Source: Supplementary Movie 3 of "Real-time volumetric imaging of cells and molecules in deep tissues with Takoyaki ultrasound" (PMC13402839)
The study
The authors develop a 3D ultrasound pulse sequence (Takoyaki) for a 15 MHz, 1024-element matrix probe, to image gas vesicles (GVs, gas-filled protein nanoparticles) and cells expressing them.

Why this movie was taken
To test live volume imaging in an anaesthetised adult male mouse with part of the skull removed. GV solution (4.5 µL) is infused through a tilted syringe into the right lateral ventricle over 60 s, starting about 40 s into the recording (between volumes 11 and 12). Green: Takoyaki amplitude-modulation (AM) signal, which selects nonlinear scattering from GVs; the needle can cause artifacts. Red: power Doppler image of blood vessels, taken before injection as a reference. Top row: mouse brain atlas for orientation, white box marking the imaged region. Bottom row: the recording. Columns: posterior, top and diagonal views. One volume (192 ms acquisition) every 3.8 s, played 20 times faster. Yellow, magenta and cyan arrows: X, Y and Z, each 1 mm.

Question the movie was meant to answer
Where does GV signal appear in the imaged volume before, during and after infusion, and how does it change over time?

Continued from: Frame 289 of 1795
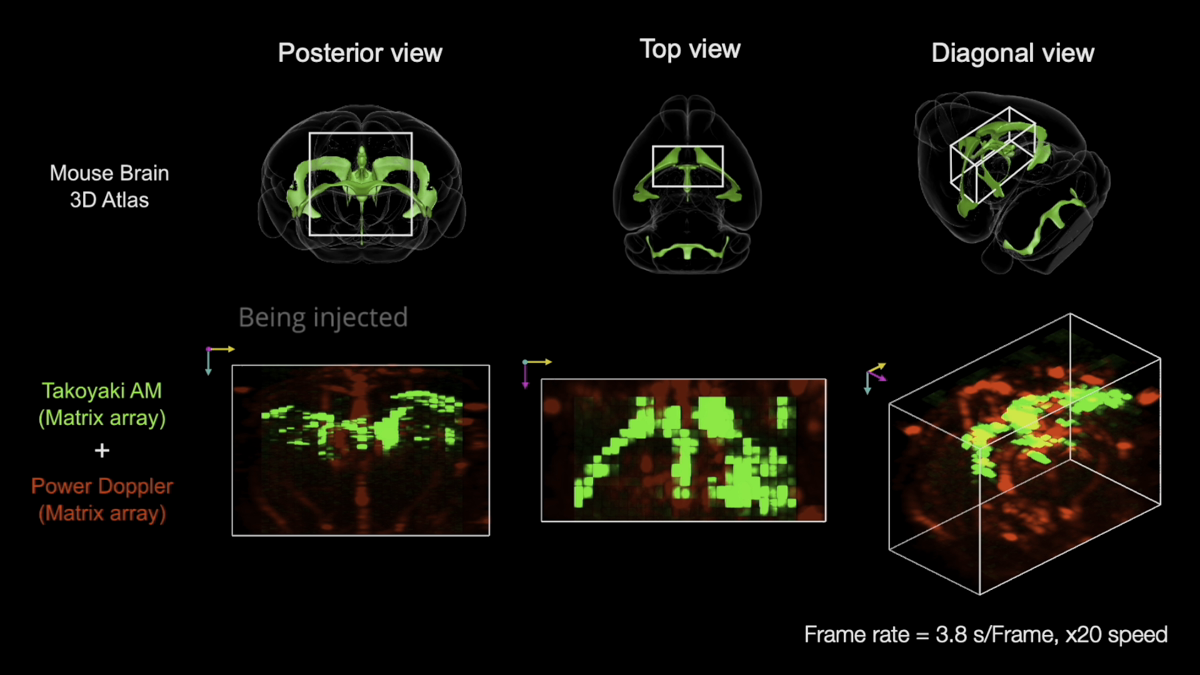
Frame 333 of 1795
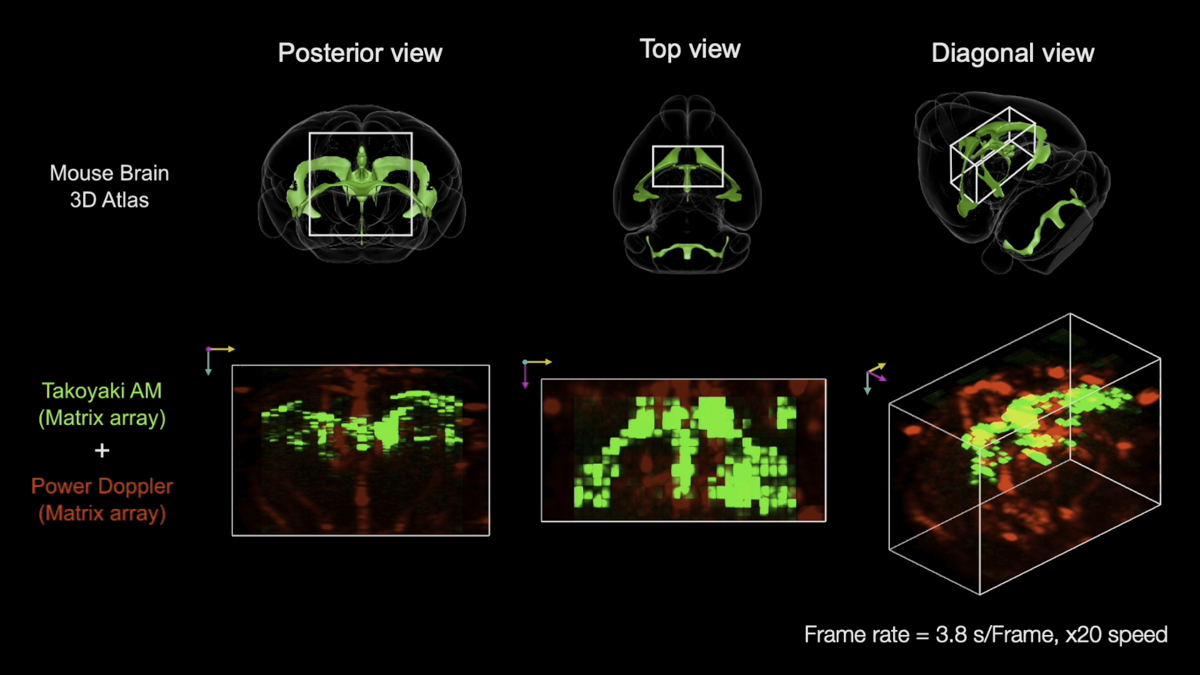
The infusion has just ended, and in its last seconds gas vesicles kept spreading across the rear of the left lateral ventricle. There the AM trail widened toward the midline from under 1 mm to about 1.5 mm, mostly over the first two or three volumes, then became slightly patchier. The right side also reached its outer limit before broadening medially, so a wider rear chamber on both sides is a likely reason. At the front, the left patch and the third-ventricle strip now almost touch in the top view, strengthening the case for passage through the left foramen, though projection could still make them appear joined.

The third-ventricle strip still does not advance backward, although its front end reaches farther forward. The right rear pool rearranges its gaps and becomes slightly denser along its medial side, with no net loss, so the infused fluid was still supplying this chamber while it filled the left. The injection label has only just disappeared, and signal has not dropped on either side. Further movement would have to rely on residual pressure, CSF flow, pulsation and cilia.

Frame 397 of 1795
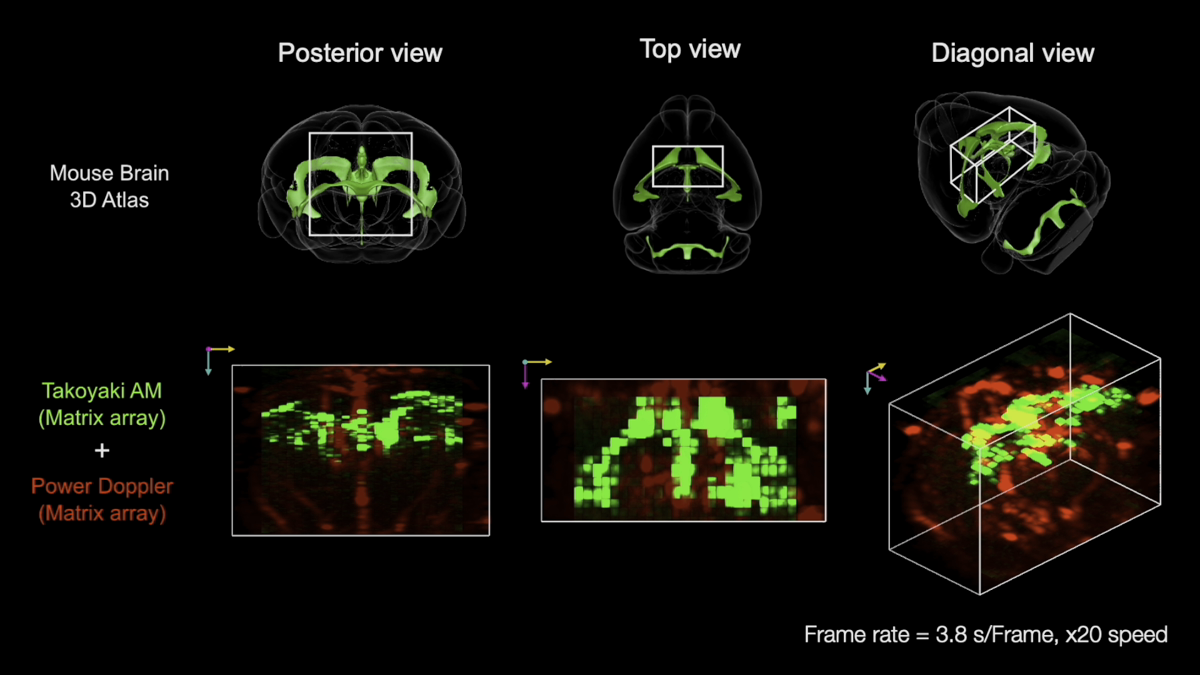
With the infusion over, the gas vesicles have stopped making rapid advances. Over about five volumes (roughly 20 s), both lateral ventricles and the midline strip keep nearly the same courses, and the third-ventricle strip neither lengthens nor retreats. The lack of new fronts after the plunger stopped fits infusion pressure as the main driver. It is not decisive, because most of the outline had already reached the field limits or stopped lengthening before then. Natural CSF turnover is much slower: 0.5 µL/min already exceeds CSF production in mice [PMC12224956], and this infusion ran at 4.5 µL/min, so little washout would be expected in 20 s.

The two sides now change in opposite directions. The rear of the left trail fills its gaps and gains signal without extending along its course, while the right rear pool dims, most clearly on its medial side, and its shallow arch thins. Residual pressure, pulsation or cilia probably even out vesicles that were most concentrated on the injected side. Because bright regions look saturated, modest changes there could go unseen.

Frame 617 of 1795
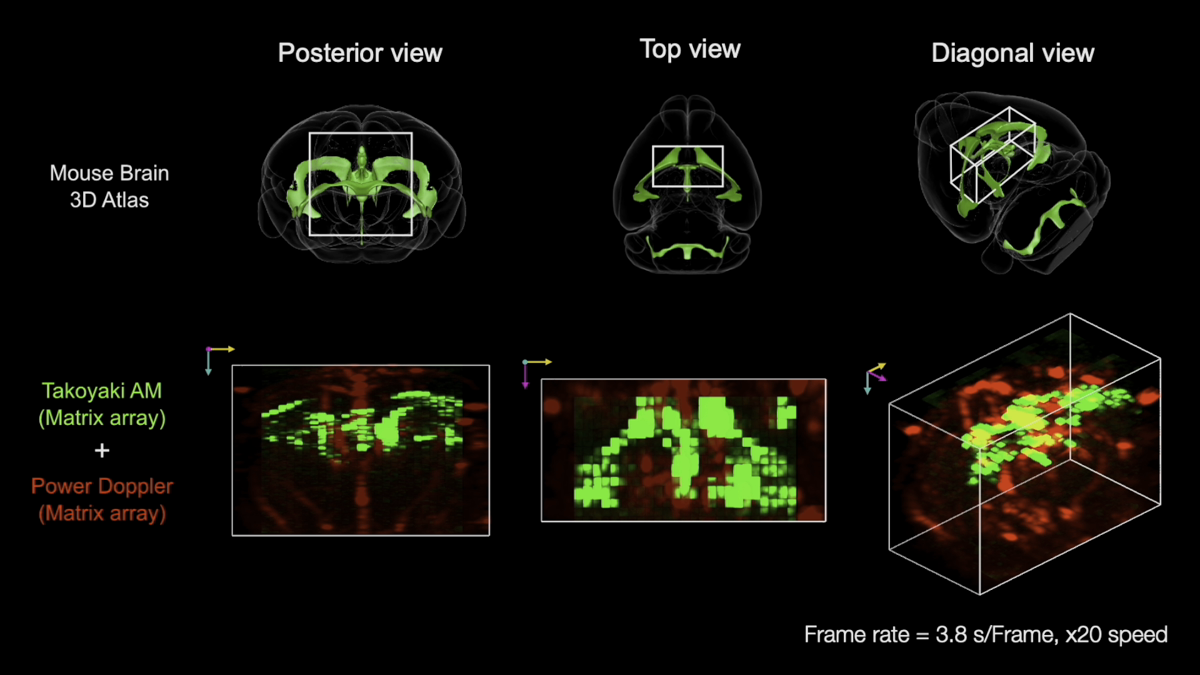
Over about 18 volumes (roughly 70 s), the gas vesicles keep redistributing slowly within the CSF chambers they already occupy, with no new rapid front and little net change in total AM signal. The third-ventricle strip keeps its length but broadens, from about 0.7 to 0.9 mm on average, so more of the chamber's width now carries detectable vesicles. Diffusion would move vesicles only a few tens of micrometres in this time, so gentle CSF motion from pulsation, breathing or cilia is a more likely cause.

The rear of the left lateral ventricle also gains signal overall and reaches farther toward the midline, even as it becomes patchier. On the injected side, the shallow arch of the right ventricle thins and the rear pool gains gaps around a persistent bright core. Signal therefore falls where vesicles were first delivered and rises downstream, which looks more like evening-out than clearance. Collapse or dilution could add to the loss on the right. Because bright regions look saturated, AM signal cannot give the true balance.

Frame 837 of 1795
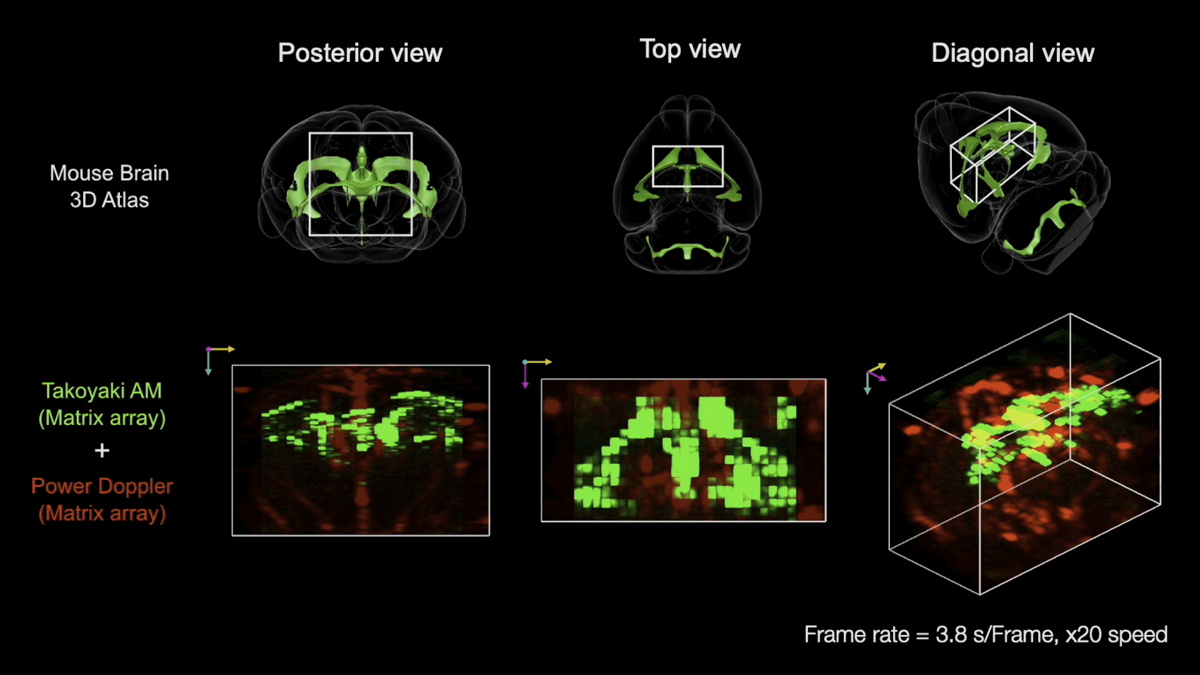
The gas vesicles remain distributed through the same CSF chambers, and their slow redistribution continues without a detectable front. Over about 18 more volumes (roughly 70 s), both lateral ventricles keep their curved paths, and the third-ventricle strip keeps its rear limit and stays a little broader than before. The clearest loss is at the front, where the foci between the left ventricle, the midline and the source thin. The left ventricle's rear patch has stopped gaining and slips slightly, while the outer fringe on the right becomes a little brighter.

Two faint signals hint at vesicles reaching places that lacked them. A weak patch is emerging medial to the left ventricle's rear trail, and in the posterior view a dim speck flickers on the midline about 1.4 mm below the third-ventricle strip. At that depth it could be the ventral third ventricle, but it is still too weak and intermittent to be sure.

Local gains alongside local losses argue against simple washout. Gradual mixing and dilution, with some vesicle collapse, could together produce this pattern. Thin margins cross the display threshold first, saturation could hide changes in the bright cores, and the source focus may still include needle artifact.

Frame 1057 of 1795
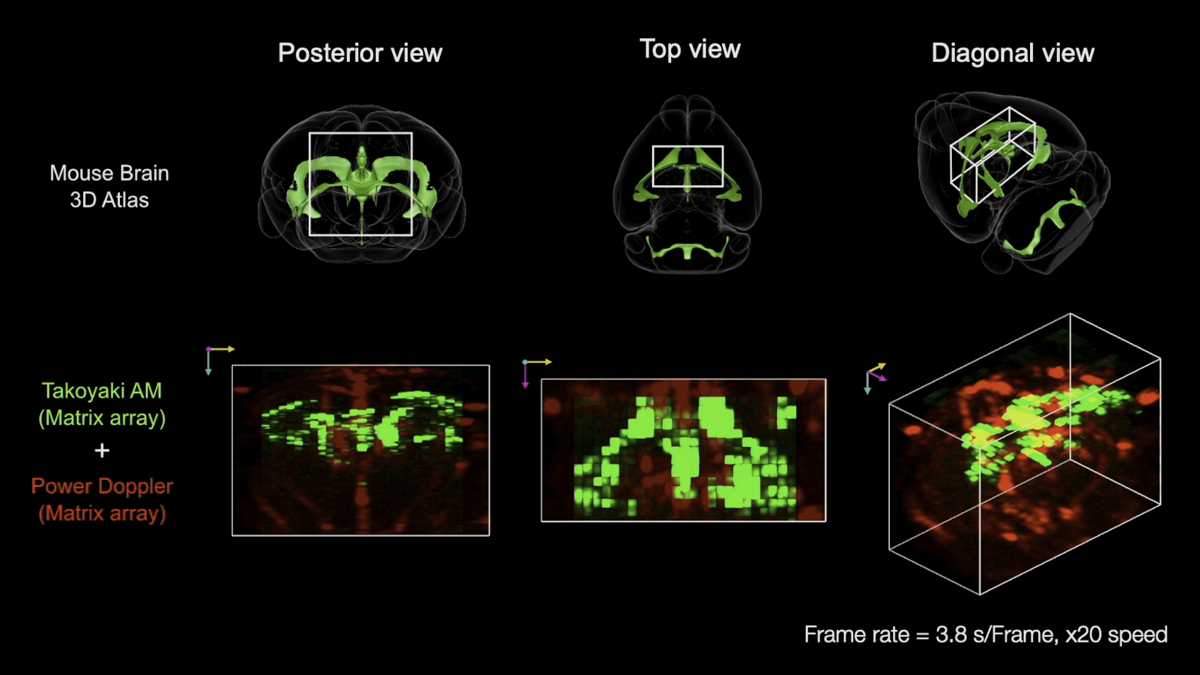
The gas vesicles still occupy the same CSF chambers nearly four minutes after infusion ended, with thinning at a narrow junction and slow arrival elsewhere. Over about 18 more volumes (roughly 70 s), the small foci linking the front of the left lateral ventricle to the midline gradually dim, reopening a gap near the presumed left foramen. A narrow passage holding few vesicles would drop below the display threshold early, so this need not mean that the passage closed or that flow reversed. The left ventricle's outer rear patch also becomes sparser, and gaps persist in the right pool.

Meanwhile, the patch medial to the left rear trail becomes distinct, so vesicles have probably spread farther across that ventricle. In the posterior view, the midline speck about 1.4 mm below the third-ventricle strip brightens and becomes steadier. It fits vesicles moving down into the ventral third ventricle, which is the usual direction of CSF flow. Less shadowing by vesicles above could also unmask it. The third-ventricle strip keeps its core and rear limit, with no signal farther back.

The source and its right-sided lobe-like focus barely change, which fits their being coupled, with saturation possibly hiding modest losses.

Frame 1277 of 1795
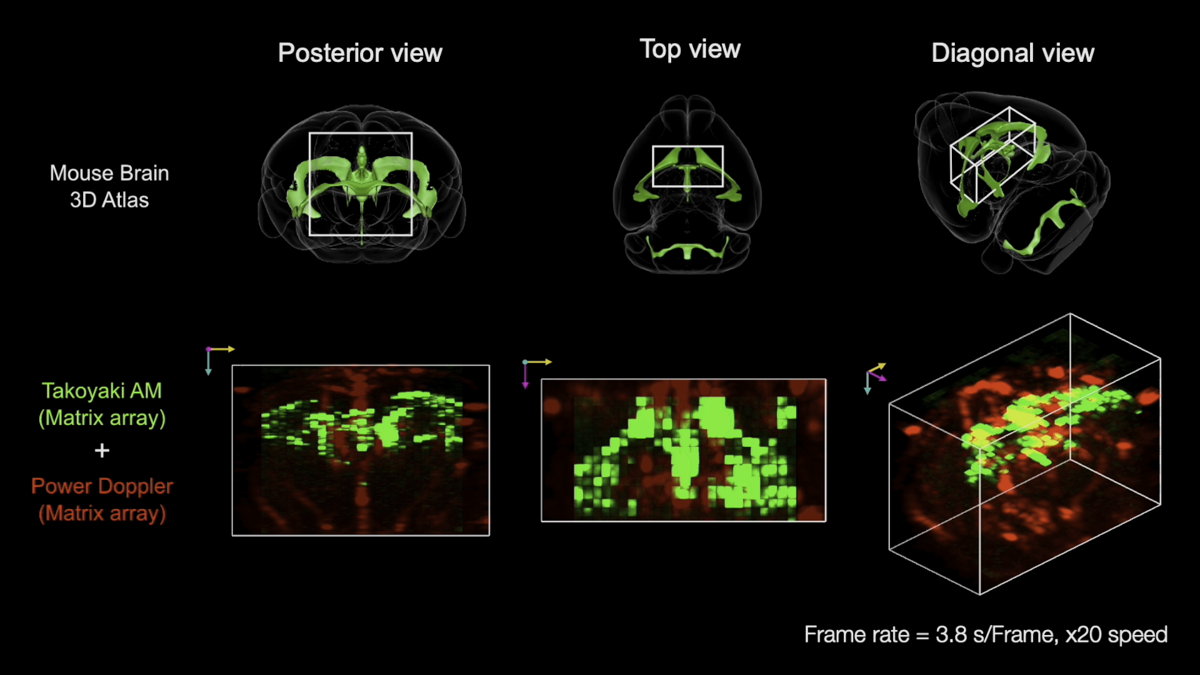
Five minutes after the infusion ended, the gas vesicles remain in both lateral ventricles and the third ventricle, but the balance between regions keeps shifting. Over about 18 more volumes (roughly 70 s), the loss falls mainly on the left ventricle's outer rear part, where the patch breaks into dimmer foci. The right pool's outer fringe and shallow arch recover slightly rather than thinning further, so the two sides are not simply clearing together.

The third-ventricle strip keeps its core and rear limit. At its front, foci between the strip and the source brighten again. Below it, the deep midline focus becomes much brighter and persists from volume to volume, and the lower end of a chain descending medially from the front of the left ventricle strengthens too. Both lie on plausible routes through the foramina into the deeper third ventricle, so vesicles are probably still working their way downward. Reduced shadowing from above remains possible.

No chamber empties from one end, as a clearing front of fresh CSF might produce. Mixing and dilution probably contribute, vesicle collapse could look the same in the fading areas, and saturation may hide losses in the cores.

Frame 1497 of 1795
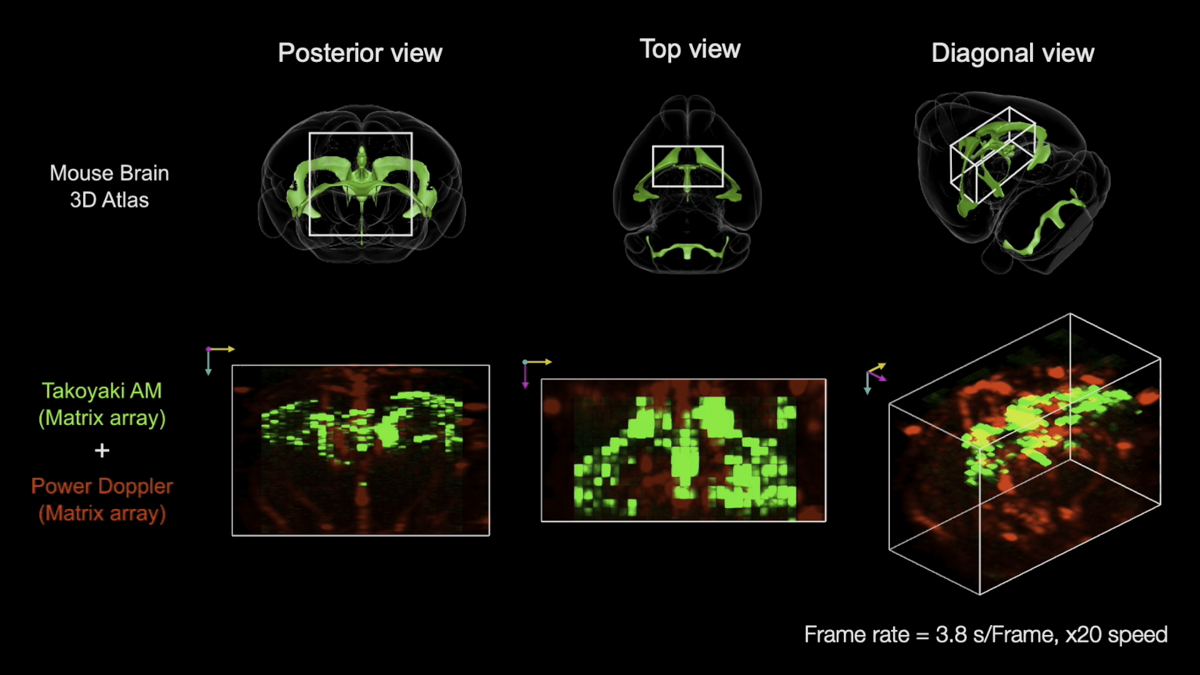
Six minutes after the infusion ended, the gas vesicles still occupy both lateral ventricles and the third ventricle, and the pattern is changing slowly rather than clearing. Over about 18 more volumes (roughly 70 s), the left ventricle's outer rear foci reach their sparsest and then level off. The right pool's outer fringe and shallow arch gain a little signal, and the right rear core persists with shifting gaps. The third-ventricle strip keeps its rear limit but loses a little of its fullness.

The deep midline focus below the strip has become bright and steady. Before infusion this spot showed only background, and since then it has risen gradually without moving. That fits vesicles collecting in the ventral third ventricle as CSF carries or mixes them downward, more than it fits a fixed artifact of the needle. Near the presumed left foramen, a focus between the front of the left ventricle and the midline becomes more distinct in both views, so vesicles are not steadily clearing from that junction.

Gains in the deep third ventricle alongside a slight loss in its dorsal strip hint at downward transfer, but saturation and reduced shadowing leave this uncertain.

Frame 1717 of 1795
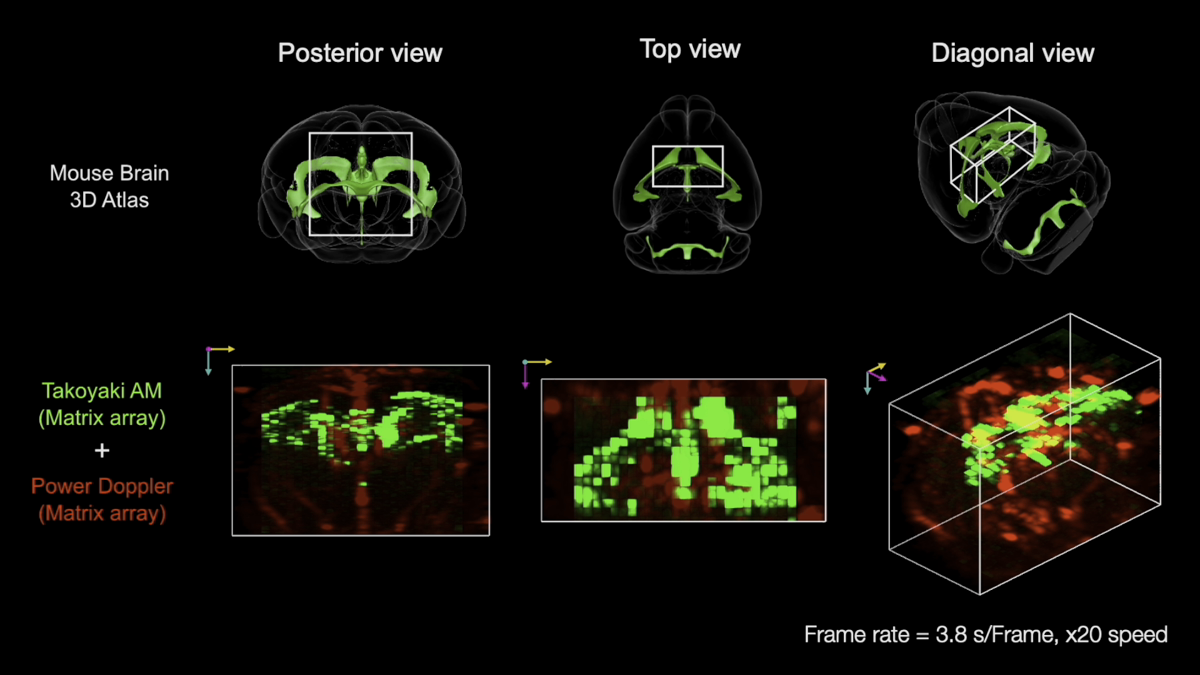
About seven minutes after the infusion ended, the gas vesicles still occupy both lateral ventricles and the third ventricle, and some thinned regions are gaining signal again. Over about 18 more volumes (roughly 70 s), the left ventricle's outer rear foci brighten and recover part of what they had lost, and the patch medial to them continues to strengthen. In the posterior view, AM signal on the outer side of the source also becomes slightly fuller. Recovery without new infusion means that the earlier fading there was not simply vesicle collapse, because collapsed vesicles do not regain their gas. Slow mixing that carries intact vesicles back into thin regions is the likelier cause.

The deep midline focus stays bright but no longer rises, and it may be close to display saturation. The third-ventricle strip above it keeps its core and rear limit while losing a little fullness. The foci near the presumed left foramen remain.

The lasting signal shows that many vesicles are still intact after repeated imaging. How many have been lost is uncertain, since saturation could hide losses in the bright cores.

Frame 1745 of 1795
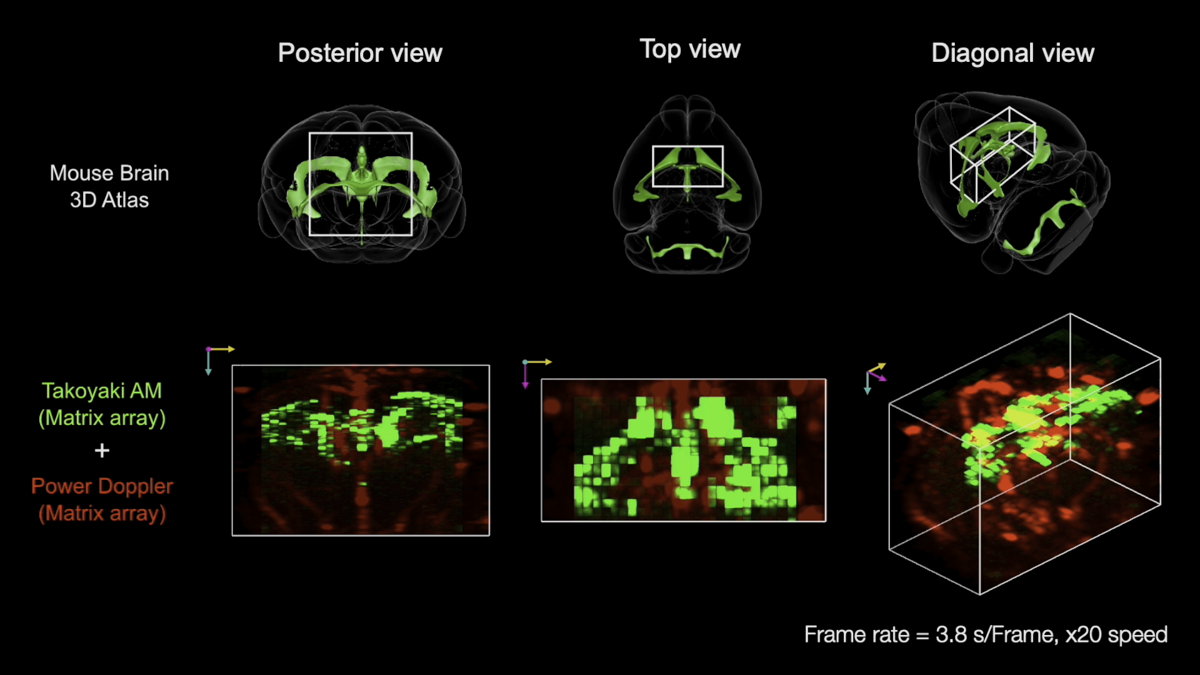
The gas vesicles did not visibly move over these two or so volumes (about 9 s), nearly seven and a half minutes after the infusion ended. Both lateral ventricles keep their curved AM paths, and the third-ventricle strip keeps its core and rear limit. The deep midline focus below it and the weak foci near the presumed left foramen also remain.

Only sparse foci, mainly at the outer rear of the lateral ventricles, change in brightness from one volume to the next. The left rear gains a little overall, in line with its recent recovery, but two volumes are too few to separate this from flicker. Arterial or respiratory pulsation could shift a thin layer of vesicles around the display threshold, and measurement noise would look the same. The lack of drift on this timescale contrasts with the millimetres covered during infusion. Infusion pressure therefore remains the best explanation for the fast spread, while the slower redistribution needs minutes to show.

